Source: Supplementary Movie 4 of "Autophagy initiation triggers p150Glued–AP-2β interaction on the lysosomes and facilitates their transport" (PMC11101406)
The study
The authors ask whether mTORC1 controls the association of the endocytic adaptor AP-2 (subunit AP-2β) with dynactin (subunit p150Glued), a partner of the motor dynein, in neurons and non-neuronal cells. Earlier work implicated this pair in retrograde transport of amphisomes in more mature axons.

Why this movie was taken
It belongs to a set comparing axons of cultured rat hippocampal neurons treated for 2 h with 0.1% DMSO (control) or 100 nM rapamycin, an mTORC1 inhibitor. From file order, this is probably the rapamycin axon segment, but no label confirms it. Neurons were transfected on day 5 in vitro with p150Glued-tdTomato (presumably red) and AP-2β-GFP (presumably green), so overlap would look yellow to orange. They were imaged live two days later by spinning-disc confocal at 37 °C. Single panel, one axon stretch running horizontally. The methods give 1 s between frames for 3 min; the file has 224 frames, so the exact timing is unsure. No clock or scale bar is evident; the direction of the cell body is not given.

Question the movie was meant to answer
Where do the two proteins appear along the axon, how often do they coincide, and do the labelled objects move?

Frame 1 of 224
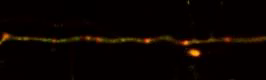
This axon is a long transport route in which dynein, walking toward microtubule minus ends, carries cargo back to the cell body. Dynactin, through its p150Glued subunit, helps dynein engage microtubules and cargo. AP-2 is best known as the plasma-membrane adaptor that gathers cargo into clathrin-coated pits, but earlier work in neurons found that it binds p150Glued through AP-2β and travels retrogradely on autophagosomes and amphisomes, the products of autophagosome-endosome fusion [PMC5385568]. mTORC1 normally restrains autophagy, so inhibiting it with rapamycin tests whether nutrient signalling controls this pairing. A companion recording of the whole neuron, labelled rapamycin, contains this same axon stretch and places the cell body beyond its p150Glued-rich turn.

At the start, AP-2β fills the axon fairly continuously with slight local enrichments, as expected from a cytosolic pool plus small membrane-bound clusters. p150Glued is also present along the shaft but concentrates in several separate puncta. Some, including two of the brightest in the middle stretch, also contain AP-2β signal, while others are mostly p150Glued. These could be dynactin-bearing organelles, microtubule plus-end accumulations or clusters of overexpressed protein; overlap at this resolution shows proximity, not binding. The intense body carrying both signals lies beside the axon, so it is probably debris or part of another process and should not count as axonal cargo. Whether any puncta move cannot yet be judged.

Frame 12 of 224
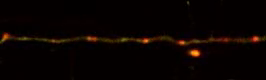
Several p150Glued-rich puncta are now moving along the axon, all toward the cell body, as expected of cargo pulled by dynein. A bright punctum enters this stretch, nearly stalls just inside it, then speeds up over the last few frames. One of a neighbouring pair closes on its partner until the two nearly merge; this could be docking, fusion or simply passing within the resolution limit. Two bright puncta containing AP-2β in the middle stretch also creep in that direction, while others stay put. The body beside the axon does not shift, so this is not stage drift.

Pausing and restarting fits organelles whose dynein engages intermittently or works against kinesin. Because the companion recording of the whole neuron shows where the cell body lies, this can be called retrograde transport; that dynein drives it is inferred from the direction and the p150Glued. The incoming punctum keeps about the same AP-2β signal while it stalls and after it sets off, so starting to move does not visibly cost it AP-2.

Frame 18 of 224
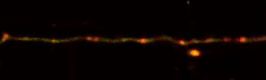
Dynein-type transport is now sustained in the incoming p150Glued-rich punctum, which advances in the same direction in every frame and covers its largest steps in the last two. A fainter p150Glued punctum ahead of it drifts the same way, yet the weak one between them holds its place, so motor engagement is set organelle by organelle, not by the axon as a whole.

AP-2β stays on the bright punctum as it accelerates, at about the level it had while stalled, and sits slightly toward the trailing edge. The small lag probably reflects sequential channel capture, though AP-2 sitting at the rear of the organelle is possible.

The double-labelled punctum in mid-axon creeps slightly the same way, while the one near the off-axis body shifts back and forth with no net progress, as expected of tethered cargo or opposing motors. The pair that had nearly merged separates again, which argues against fusion and favours a transient encounter.

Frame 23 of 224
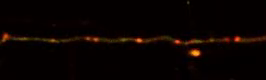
Dynein-type transport is switching between organelles: one stops as another starts, so motor engagement is still set locally. The incoming p150Glued-rich punctum takes one more large step and then stalls just short of the weak stationary punctum ahead. That could reflect dynein disengaging, opposing kinesin, or crowding.

The double-labelled punctum near the off-axis body stays put at first, then moves steadily the same way. This corrects my earlier reading of it as tethered: it was probably paused cargo. It looks richer in p150Glued as it travels, but sequential channel capture could offset its AP-2β signal. The mid-axon punctum keeps creeping in that direction with both signals together, the better example here of shared movement.

Farther along, the faint p150Glued punctum appears to slip away from a small AP-2β enrichment, which stays in place. That AP-2 is probably a separate pool, perhaps at the plasma membrane, so their earlier overlap may have been mere proximity.

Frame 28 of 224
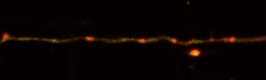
Dynein and kinesin now seem to compete on the same organelles, because the double-labelled mid-axon punctum reverses. After a brief hold it moves back, against the prevailing traffic, with AP-2β and p150Glued still together. Sharing p150Glued and AP-2β therefore does not commit an organelle to one direction. Dynactin can stay aboard while kinesin takes over, though diffusion or recoil on a tether could also explain so short a step. In a reconstituted system, vesicles carrying dynein-dynactin and kinesin-3 paused and reversed without any regulator [PMC10662051]. The movement is no longer all one-way, as I first described it.

The incoming p150Glued-rich punctum paused only briefly, then crept forward in small, regular steps until its edge met the weak punctum ahead. AP-2β remains on it at this slow pace, if anything slightly weaker by the end. The punctum near the off-axis body also keeps advancing slowly.

One member of the neighbouring pair catches up again and the two become indistinguishable. Since they separated last time, this is probably another encounter, not established fusion.

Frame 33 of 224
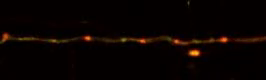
Opposing motors are still at work on this axon's cargo: the punctum near the off-axis body now reverses, following the bend of the axon against the prevailing traffic before pausing. This second short reversal, with p150Glued still strong, fits brief kinesin dominance or slipping back while dynein is disengaged. Behind it, the faint p150Glued carrier that had left the AP-2β enrichment has passed the off-axis body and closes on the reversing punctum, which now shows a faint p150Glued tail toward it. The mid-axon punctum, which reversed earlier, now hardly moves.

The incoming p150Glued-rich punctum inches forward, makes a larger step, then slows again as it reaches the weak punctum's position. The two signals become hard to separate, although the weak one may have shifted slightly ahead first. Overlap, docking or being carried along are all possible.

The former pair stays together as one compact punctum and creeps in the prevailing direction. Shared movement makes lasting association more likely than I suggested, but does not establish fusion. The AP-2β enrichment between this punctum and the mid-axon one stays in place without comparable p150Glued, supporting a separate, non-transported AP-2 pool.

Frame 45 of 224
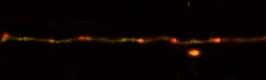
Dynein-type transport resumes in short bursts separated by pauses, and cargo that had reversed returns to the prevailing direction. The punctum near the off-axis body takes one small forward step early, then holds; the mid-axon punctum stays parked until a similar step at the very end. Their reversals were therefore brief excursions, as expected if dynein stays on the organelle and re-engages.

The incoming p150Glued-rich punctum waits, advances over a few frames, slips back slightly and recovers. It ends against a weak enrichment ahead that has hardly moved, so proximity or crowding is more likely than pickup. It keeps modest AP-2β signal throughout.

The pair I read as probably lastingly associated elongates again into two partly resolved p150Glued peaks, so that reading was too strong; repeated contact or loose tethering fits better. Between it and the mid-axon punctum, the AP-2β enrichment stays in place but looks more spread along the shaft, consistent with a local membrane or cytosolic pool rather than transported cargo.

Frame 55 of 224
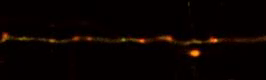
Dynein-type transport restarts on individual organelles, and one such restart now splits the neighbouring pair. Its leading p150Glued punctum stretches away and then clearly leaves its partner behind in the last frames, in the prevailing direction. This again favours transient contact or a loose tether that gave way over fusion.

The punctum near the off-axis body holds, moves along the bend, then stalls. Its AP-2β signal rises as it reaches an AP-2β-rich part of the shaft, so overlap with that local pool, more than fresh recruitment, could explain the change. The incoming punctum creeps forward and now overlaps the weak enrichment ahead, with p150Glued leading and AP-2β behind. Meanwhile the mid-axon punctum slips slightly backward, too little to assign to kinesin.

The stationary AP-2β enrichment tightens early into a compact spot and stays so. It holds some p150Glued too, but about half as much relative to AP-2β as the moving puncta. This corrects my impression that it was spreading, and suggests a membrane-bound cluster, possibly a clathrin-coated pit, though a focus change could contribute.

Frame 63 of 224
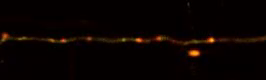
Dynein-type transport restarts almost together on three organelles. The leader of the former pair runs, pauses, then makes its largest step at the end, leaving its former partner behind. After holding still, the mid-axon punctum advances in the same late window, as the punctum near the off-axis body speeds up from a slow creep. The former partner, the AP-2β spot and the off-axis body stay put, so this is not drift. Such timing could be coincidence or a brief local change favouring dynein.

The punctum near the off-axis body coincides closely with AP-2β while slow, then p150Glued pulls ahead and AP-2β trails near where the AP-2β-rich shaft already lay. This supports passage through a local pool, although sequential channel capture could also produce the offset. The mid-axon punctum keeps both signals while advancing, so it remains the stronger case for shared transport.

The incoming punctum and the weak enrichment now form one compact, double-labelled spot that barely advances; fusion cannot be told from overlap.

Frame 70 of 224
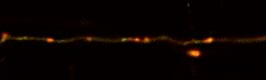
Dynein-type runs end in two different settings, so stopping also seems to be decided locally. The punctum near the off-axis body travels quickly in the prevailing direction over the first few frames, then halts just behind the slowly creeping mid-axon punctum and holds. That fits crowding or a shared obstacle, though chance dynein disengagement would look the same. The leader of the former pair slows more gradually and nearly stops where an AP-2β enrichment already lay, so its stronger AP-2β signal there could be overlap with that pool.

The first of these corrects my local-pool reading: it left the AP-2β-rich shaft behind, yet shows clear AP-2β once stopped. It probably carries its own AP-2β, with the offset during the run coming from sequential channel capture.

Faint p150Glued appears ahead of the mid-axon punctum, perhaps a small carrier or tubule separating from it. The incoming spot elongates, but the off-axis body does too, so this may not be separation.

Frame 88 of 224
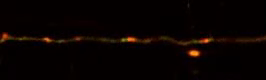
Dynein-type transport now carries two organelles out of the mid-axon stop together, after what may have been a brief tug-of-war. The mid-axon punctum edges forward as the faint carrier ahead of it drops back and rejoins it, then slips back against its follower. The return favours a short-lived tubule or a second small organelle over lasting fission. The touching pair then advances, partly separates during its fastest stretch, and closes up again beside the stationary AP-2β spot. The punctum in front is the one richer in both proteins before, during and after the contact, so the two probably kept their order, although a swap within the resolution limit cannot be excluded. Contact again does not establish fusion.

A weak AP-2β-rich enrichment stays where the follower had been parked. This qualifies my last reading: part of its AP-2β signal there was probably local, although both travelling puncta still show some.

The incoming spot waits, then steps forward at the end with p150Glued ahead and AP-2β trailing, from either a local pool or sequential channel capture. Farther along, the trailing partner of the former pair, parked until now, makes a sustained run over the first third of the interval and parks again, while its old leader creeps. The prevailing direction persists.

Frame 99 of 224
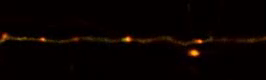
Dynein-type transport passes from the incoming punctum to one farther along, so runs are still started and stopped organelle by organelle. The incoming p150Glued-rich punctum makes its main advance over the first few frames, then parks near the off-axis body with little further progress. Its AP-2β overlaps p150Glued most closely as it slows, while the trailing signal behind it fades. That fits AP-2β travelling with it and offset by sequential channel capture, but it has also entered a stretch already rich in AP-2β, so the local pool may contribute.

The mid-axon pair draws into one compact spot and stalls against the stationary AP-2β, which now sits at its leading edge. This looks like crowding or docking; the two p150Glued puncta can no longer be resolved, though earlier contacts came apart.

The leader of the former pair holds at first, then runs in the prevailing direction over the last frames. Its old partner shifts only slightly, so any tether between them is gone.

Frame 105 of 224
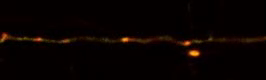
Dynein-type transport now restarts on two well-separated organelles at different times, again pointing to control on each organelle. The incoming p150Glued-rich punctum ends its pause almost at once, moves steadily past the off-axis body into the bend of the axon, then stalls over the last two frames. The former partner, nearly still until then, speeds up and takes its largest step at the end. Its old leader keeps advancing slowly and steadily but is outpaced, so the gap narrows: the partner is motor-competent cargo that had been paused.

The incoming punctum carries AP-2β along its trailing edge while running, and the signals coincide again once it stalls, supporting sequential channel capture as the cause of the offset. A weaker AP-2β-rich stretch stays on the shaft behind it, so my local-pool explanation also holds in part.

The mid-axon pair edges onto the AP-2β spot at its front, and the separate AP-2β edge disappears into the compact double-labelled punctum. That is overlap; pickup would require the AP-2β to leave with it.

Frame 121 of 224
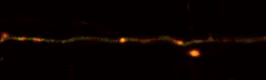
Dynein-type transport is now most sustained in the former pair. Both p150Glued puncta run in the prevailing direction, the trailing partner faster and accelerating late, so the gap to its old leader shrinks by about a third. Separate speeds on the same stretch again place motor control on each organelle. AP-2β overlaps the partner early in its run, but a faint AP-2β stretch remains where it passed, so that overlap was probably partly local. The leader's p150Glued dims while its AP-2β holds, so it looks richer in AP-2β as it runs into an AP-2β spot already present on the shaft.

The incoming punctum stays nearly parked in the bend, creeps, then steps forward at the end. AP-2β overlaps p150Glued well during this step, strengthening the case for shared transport, although the step is short.

The mid-axon pair rounds into one compact, AP-2β-rich spot centred where the stationary AP-2β had been, and its trailing p150Glued is drawn in. p150Glued in the compact spot stays at the top of the display range, so closer packing explains the change better than p150Glued loss; AP-2β pickup remains untested.

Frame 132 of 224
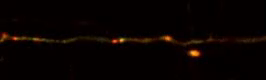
Dynein-type transport now pulls a p150Glued-rich punctum out of the compact mid-axon spot, and it leaves with AP-2β of its own. The spot stretches, the punctum emerges on the cell-body side, and once the two separate it shows a distinct AP-2β peak about two and a half times the neighbouring shaft signal, with the same AP-2β to p150Glued proportion as the puncta that arrived. The spot left behind is also brighter in both proteins than the AP-2β spot was before the pair came. The simplest account is that one of the pair departed with the AP-2β it brought, while the other stayed parked on the stationary AP-2β. That fits crowding or docking; it shows neither AP-2 pickup nor AP-2 loss.

The incoming punctum climbs steadily out of the bend with AP-2β and p150Glued largely together and leaves no bright AP-2β spot behind, another strong case for shared transport, although the AP-2β-rich shaft it reaches last adds local signal.

In the former pair, the leader advances and then stops while its partner stays nearly parked. A faint AP-2β-rich signal seems to part from the leader and travel the other way, away from the cell body, reaching the parked partner within a few frames; this is probably a small anterograde carrier.

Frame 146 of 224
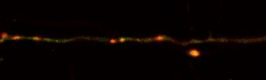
Dynein-type transport now concentrates on the incoming p150Glued-rich punctum, which nearly holds beyond the bend and then accelerates in the prevailing direction over the last few frames. AP-2β coincides closely with p150Glued while it is slow, but trails behind once it speeds up. That speed dependence again favours sequential channel capture over AP-2 leaving, and supports shared transport. Part of the trailing signal could still be AP-2β left on the shaft, and only another pause would distinguish them.

The p150Glued punctum that left the compact mid-axon spot creeps only slightly farther and keeps its AP-2β, at a steady level. The spot behind it stays in place with both proteins still brighter than before the pair arrived, as expected if one organelle remains parked there.

In the former pair, the partner stays parked and the leader slips slightly backward, or lengthens that way. The leader looks richer in AP-2β only because its p150Glued signal falls a little; neither punctum gains AP-2β measurably, so there is no sign of recruitment while they rest.

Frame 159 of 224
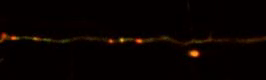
Dynein-type transport keeps the incoming p150Glued-rich punctum running without a full stop: it starts fast, slows midway, then speeds up again over the last few frames. This more than halves its distance to the AP-2β spot. One organelle changing speed this way fits a varying number of engaged dyneins or changing drag.

AP-2β signal stays within the punctum throughout, and the shaft it leaves behind shows no comparable bright deposit. That answers part of my last doubt: most of this AP-2β is probably carried along rather than left on the axon. p150Glued leads most in the two fast stretches and least in the slow one, as sequential channel capture would give, so the offset need not mean that dynactin sits at the organelle's front.

The p150Glued punctum that left the compact spot creeps a little farther, still with its own AP-2β peak. In the former pair, the leader sets off over the last frames and its p150Glued brightens while its AP-2β changes little, so it only looks poorer in AP-2β. Its partner barely moves and holds both signals. AP-2β therefore leaves or joins none of these puncta detectably during the interval.

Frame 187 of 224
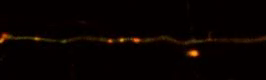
Dynein-type transport has mostly halted in mid-axon, but farther along one organelle completes its run. The leader of the former pair speeds up early and reaches the p150Glued cluster where the axon turns out of view. The two can no longer be resolved, and the cluster brightens in p150Glued for much of the interval, consistent with the leader adding its signal. Late on, the cluster dims as double-labelled signal rises just beyond the turn, so some cargo may have moved on, though identities are lost here. A fainter p150Glued signal remains briefly behind, perhaps a second small carrier.

The incoming punctum stops accelerating and only creeps, short of the stationary AP-2β spot. This supplies the pause I wanted: AP-2β remains within it, strengthening shared transport. The p150Glued punctum ahead of that spot makes no lasting progress, and the trailing partner stays parked with both signals, so pausing is still set organelle by organelle.

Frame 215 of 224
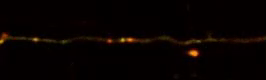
Dynein-type transport resumes on the incoming p150Glued-rich punctum after another small reversal. The punctum first slips slowly backward, recovers that distance, then runs forward over the last few frames and closes in on the AP-2β spot. Brief kinesin dominance or dynein disengagement could explain the slip. The AP-2β spot also drifts away from the cell body over the same period, by a similar small distance, and partly returns, while the p150Glued punctum ahead stays put. The spot is therefore not rigidly fixed, as expected if it includes one of the organelles that stopped there earlier; a loose membrane anchor or a local shift of the microtubules could also move both.

The incoming punctum looks richer in AP-2β during its run, with a faint p150Glued-rich tail behind. Some of the added AP-2β signal is probably blur from the neighbouring spot. The two remain distinguishable, so this is contact without evidence of fusion or AP-2 transfer.

The trailing partner farther along remains nearly parked with both signals, so moving cargo is now the exception.

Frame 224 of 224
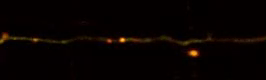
Dynein-type transport brings the incoming p150Glued-rich punctum onto the AP-2β spot, where it stops. The gap closes steadily while the spot and the p150Glued punctum ahead hold their places; the two signals then merge into one compact, bright double-labelled spot that does not advance over the last few frames. It is the third punctum to stall here, so the site probably crowds or docks cargo, perhaps through a local membrane or microtubule obstacle. The merged peak brightens in AP-2β, but the AP-2β summed over the spot and the newcomer does not rise, which is what simple overlap would give; fusion or AP-2 transfer remains unproven, and the earlier visitor that left did so with its own AP-2β. A faint p150Glued-rich streak stays just behind the spot, with shaft AP-2β beyond it.

The trailing partner farther along stays parked with both signals; its small dip in the last frames lies within its earlier fluctuations.

Across the movie, AP-2β and p150Glued do travel together on the clearly moving puncta, intermittently and mostly toward the cell body, alongside stationary AP-2β. Only comparison with the control across many axons can show whether mTORC1 controls this.

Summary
In this rapamycin-treated axon, p150Glued marks motile organelles, probably dynein cargo, and AP-2β rides on them as well as filling the shaft and forming stationary spots. A companion recording of the whole neuron is labelled rapamycin and shows the same puncta moving toward the cell body. Times are frame numbers (about seconds if the stated 1 s interval holds). By frame 12 several p150Glued puncta moved retrogradely while others paused. Short reversals followed around frames 24–33, then prevailing movement resumed. The neighbouring pair met and separated repeatedly, splitting clearly by frame 55; its leader reached the axon's turn at about frame 163. Two mid-axon puncta came together by frame 88 and stalled at a stationary AP-2β spot; one left from frame 125 with its own AP-2β, and the other probably stayed. The incoming punctum crossed the bend (frames 105–132), ran until about 159, paused, slipped back, and stopped on the same spot by about 221. Starts and stops mostly occurred organelle by organelle, which suggests local motor control.

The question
Largely answered for this one axon. Both proteins occur all along it: AP-2β as a near-continuous shaft signal with spots, p150Glued mainly as discrete puncta (frame 1). In sampled frames nearly every clear p150Glued punctum (94–99%) had an AP-2β peak at the same place, against about 14–24% when positions were shifted; only about 60% of AP-2β peaks had a clear p150Glued punctum. The main moving puncta carried AP-2β at roughly two to three times the shaft level, including the one that left the AP-2β spot (frames 125–224). Movement was mostly toward the cell body, with pauses and brief reversals (frames 12–33, 55–88, 132–159). Overlap does not prove binding, signal bleed between channels cannot be excluded, and a small speed-dependent offset fits sequential capture. The DMSO control segment also shows double-labelled puncta, moving and stationary, with similar coincidence (94–99%), so one axon of each shows no obvious mTORC1 effect; that needs many axons.

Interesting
1. Three puncta stalled at the same AP-2β spot (two at frames 88–121, one at 215–224), one of them only temporarily. It could be an endocytic site, presynaptic bouton or microtubule obstacle. Confidence is moderate that cargo stops there, low on the cause. Test with kymographs from many axons plus clathrin, synaptic and microtubule markers.

2. Organelles with both proteins reversed briefly, then resumed (frames 23–45; another slip at 187–206). Kinesin may take over while dynactin stays aboard, or dynein may let go; purified dynein-dynactin and kinesin-3 on vesicles can produce reversals without regulators [PMC10662051]. Confidence is moderate for the reversals, low for the mechanism. Test with simultaneous two-colour capture, acute kinesin or dynein inhibition, and LC3 to identify amphisomes.

3. After the early incoming punctum, no bright p150Glued punctum entered behind it, and the companion recording shows none on the adjoining distal stretch as far as the next large cluster. Signals fell only by about a fifth to a quarter, too little for bleaching to hide a bright punctum. Supply may be sporadic, blocked farther out or reduced by treatment. Confidence is moderate for the gap, low for the cause. Test by counting entries in longer matched control and rapamycin recordings.

